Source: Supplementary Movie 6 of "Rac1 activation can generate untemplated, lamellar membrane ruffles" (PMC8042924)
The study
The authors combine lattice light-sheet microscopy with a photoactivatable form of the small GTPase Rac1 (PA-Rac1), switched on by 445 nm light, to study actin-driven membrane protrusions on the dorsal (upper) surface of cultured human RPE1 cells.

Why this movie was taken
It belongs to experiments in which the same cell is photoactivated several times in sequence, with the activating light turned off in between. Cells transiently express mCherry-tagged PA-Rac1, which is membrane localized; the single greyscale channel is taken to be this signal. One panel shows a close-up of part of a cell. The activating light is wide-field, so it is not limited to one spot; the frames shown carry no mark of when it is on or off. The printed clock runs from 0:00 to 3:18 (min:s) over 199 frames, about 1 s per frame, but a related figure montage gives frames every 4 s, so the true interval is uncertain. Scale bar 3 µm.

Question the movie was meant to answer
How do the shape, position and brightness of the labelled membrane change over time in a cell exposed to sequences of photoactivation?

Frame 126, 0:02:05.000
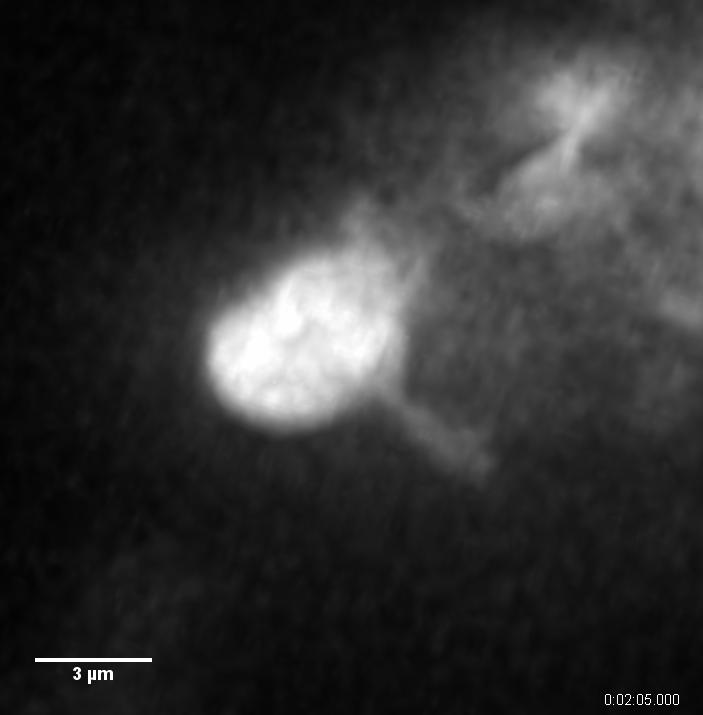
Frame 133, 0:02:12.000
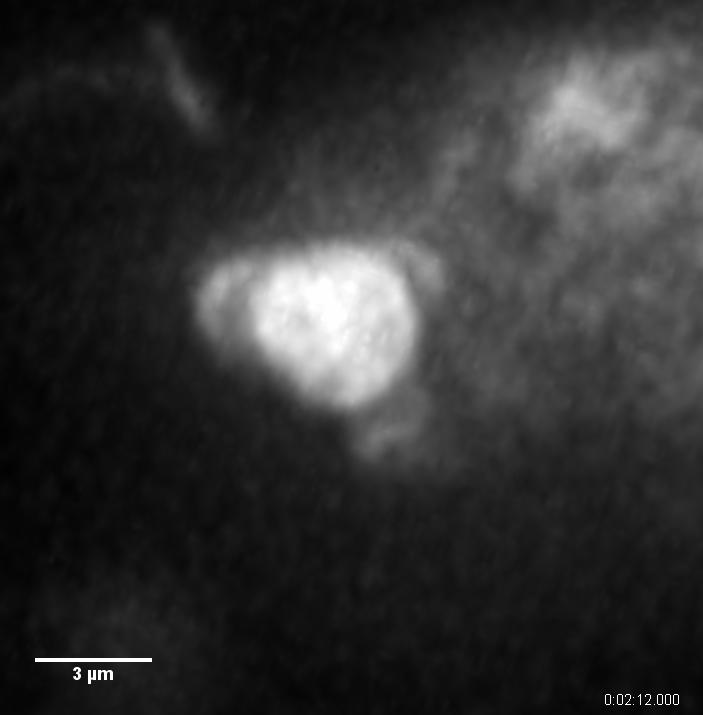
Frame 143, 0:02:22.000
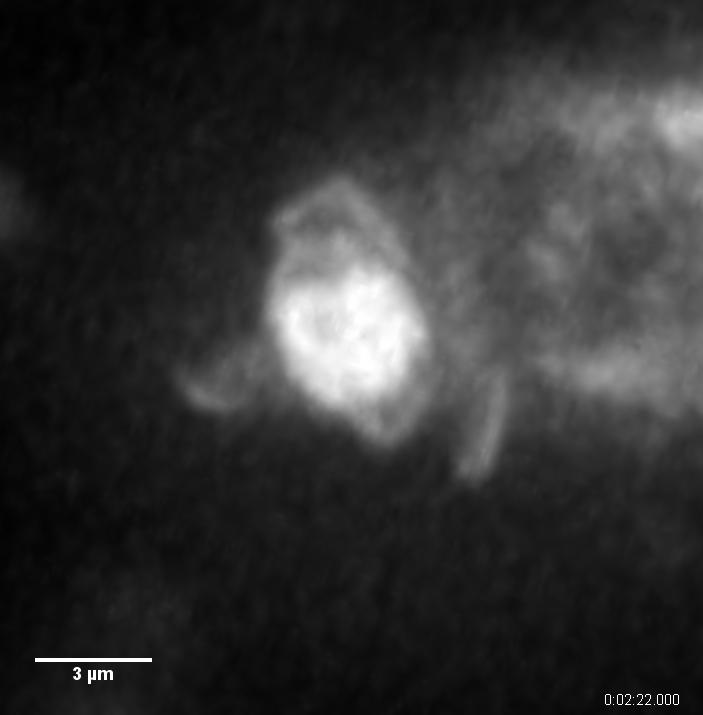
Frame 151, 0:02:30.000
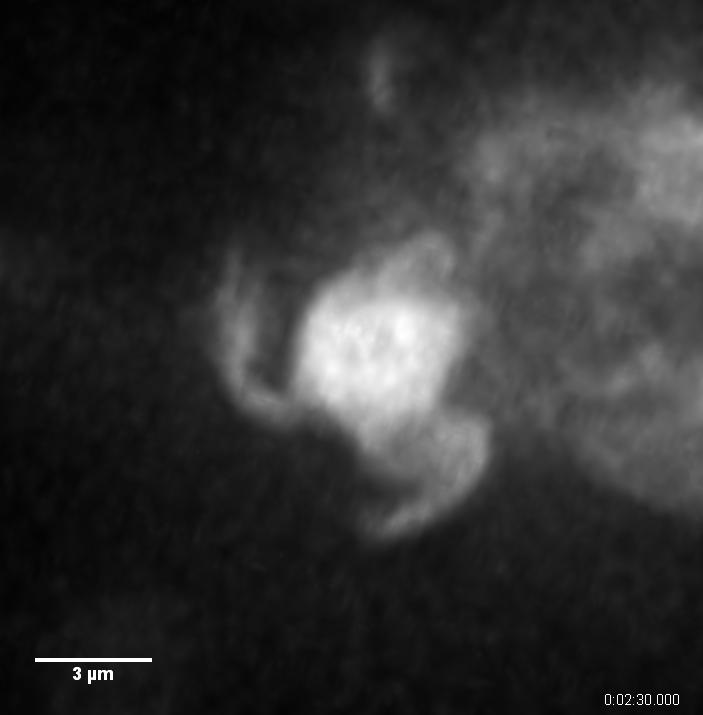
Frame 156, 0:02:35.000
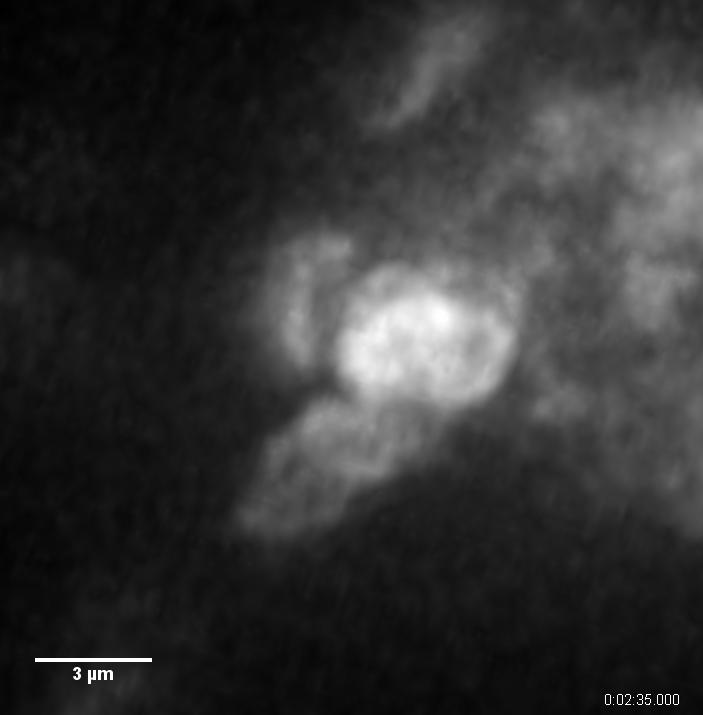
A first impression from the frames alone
The sheets around the core seem to travel around it in one common direction, like a slow pinwheel. Seen: the notes treat these folds as unrelated swings, but the sheets share one sense of motion, clockwise as displayed. The side fold goes from the core's inner-lower side (frames 125-126), through below (131-136), to the outer-lower spike (142) and the outer hook (148-153). The inner fold goes from the upper-inner side (131-136), down the inner flank (142-143), to the lower sheet (148-153) and the tongue on the opposite side (156-164). The outer loop (131-136) is followed by a loop on top (142-143) and a cap on the upper-inner side (148-153). In frames 148-151 two arms also curve in the same sense. Established: chiral actomyosin flows, twisting and rotation of actin bundles are known in other cells. Inference: the collapsed ruffle mass may twist about an axis perpendicular to the membrane, through torque from chiral actin or myosin, or by unwinding of wrapped sheets. Such torsion could also help pack sheets into a ball. An actin wave circling the core would look similar without material rotation. Linking the loop at 131-136 to the one at 142 is the weakest step, because the notes read these as a fall and a separate rise.

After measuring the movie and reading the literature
Membrane sheets circle a collapsed ruffle one way
In one cell, as one crumpled ball of membrane unfolds, the two sheets that could be tracked both sweep around it in the same direction by about 150 degrees, which the paper's own text and figure already show as rotational unfurling; nothing here shows that molecular handedness drives it.

When activating light is switched off, tall ruffles on this cell collapse into a bright compact mass that later opens again. The first reader suggested that sheets around the mass share one direction of travel. In this one event, 2 of 2 tracked sheets do. One leaves the lower right, passes underneath and becomes the left hook; the other leaves the upper right, comes down the right flank and becomes the lower-left tongue. Unwrapped around the moving core, both are slanting bands while the cell body stays still. A tracker free to go either way gives net turns of 146 and 160 degrees, with four and one backward steps. In the outermost ring 49 of 50 starting frames are clockwise. Flow around the core exceeds all 52 control windows from frame 126 on, but the window 116-145 does not. The third feature, a loop, is linked only by the turning long axis of the mass.

Several measurements limit this. Nearer rings stall or reverse slightly around frames 136-145, and direction becomes mixed after about 166. Texture inside the core gives mixed signs, so a core turning as a solid is not shown.

The cause is untested. The likeliest account is unwinding of a wrapped ruffle, its direction set by how it happened to fold. Side views show the mass first as an upright column that leans over, so early turning may be tipping seen from above. A circling polymerization wave remains possible: spiral dorsal ruffles take 5-10 minutes per turn. Chiral torque has a precedent in filopodia, but here there is one event, no perturbation, and the one other mass followed in the same cell changes its sign of turning.

The source paper already reports the phenomenon. It says unfurling showed rotational motions driven by polymerization, and Fig. 2d follows the same two sheets with arrows, both clockwise. It also says switching Rac1 off gives folding with rotational features. In the text read I found no angle, speed or shared sense.

One weak lead is left. The long axis turns by about 40 degrees between frames 110 and 125, in the OFF bar of Fig. 2c by panel matching. Contraction might then start the turn. But the paper's own light labels disagree and early flow is not exceptional. Scoring many collapses in raw volumes with exact laser times would settle it.

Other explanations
1. Chiral actomyosin torque twisting the mass, about 10%. Tests needed (handedness over many collapses; formin, Arp2/3 or myosin II inhibition) cannot be run here. For: one shared sense in 2 of 2 sheets; filopodial shafts twist with a handedness bias. Against: one event; the one other mass in the cell is mixed in sign; solid core rotation not shown; the paper detected no MyoIIA enrichment in ruffles.

2. Polymerization wave running along a ruffle rim without material turning, about 15%. Test needed (photomarking) cannot be run. For: spiral circular dorsal ruffles exist at 5-10 min per turn; a full turn here would take about 5 min if frames are 4 s apart (inferred). Against: arms keep recognisable hooked shapes while moving.

3. Tipping of an upright column seen in projection, about 10% as sole cause, likely a contributor early. Test needed (raw volumes) not available. For: Movie 4 side view shows an upright mass leaning over at frames 46-54; early flow is within control range. Against: does not give two separate sheets circling by about 150 deg later.

4. Different sheets rising and falling at successive sites, about 3%. Against: continuous tracks, 4 and 1 backward steps. For: nearer rings stall at 136-145.

5. Drift, view rotation or splice, about 2%. Against: static cell-body bands; no abrupt frame-difference spike or duplicated frame through the event.

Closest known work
Nearest: PMC8042924 (source, opened): same event, same two sheets, called rotational unfurling; left over are only the angle, the rate, an explicit common sense and a tentative earlier start. PMC8960877 (opened, passages): filopodia twist and rotate, 51% counterclockwise and 9% clockwise of 68 tips seen from the tip, reduced by myosin V or X depletion; a thin bundled shaft, not a ruffle mass. PMC4289068 (opened, passages): circular dorsal ruffles rarely run as spiral waves, 5-10 min per turn; a surface wave, not sheets around a collapsed core. PMC8355319 (opened, passages): light-sheet imaging of macropinosome formation, sheets curl back, reported twisting tentpoles discussed; no pinwheel in passages read. Not opened (abstracts only): PMC12387757, clockwise nuclear rotation in epithelial cells; PMC6432717, chiral actin swirling; PMC10646037, myosin IC chiral filament rotation.

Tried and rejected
Centroid-fixed polar unwrapping to remove drift. Correlation and flow with a synthetic rotation control. Angular correlation inside the core gave mixed sign, so solid rotation is not claimed. The random-centre null in a check overlapped the pinwheel and was replaced by one excluding it; a check gave no output. Movie 5 laser labels were first read at the wrong place, then re-read; they conflict with Fig. 2 and were not used for timing. Second mass as a handedness test: coarse and mixed. Displayed sense was not turned into molecular handedness: the main movie and Movie 5 look related by a half turn rather than a mirror (inferred), but the orientation of the raw data is unknown. Not run: inhibitors, photomarking, raw-volume tracking, counts in many cells (no data).

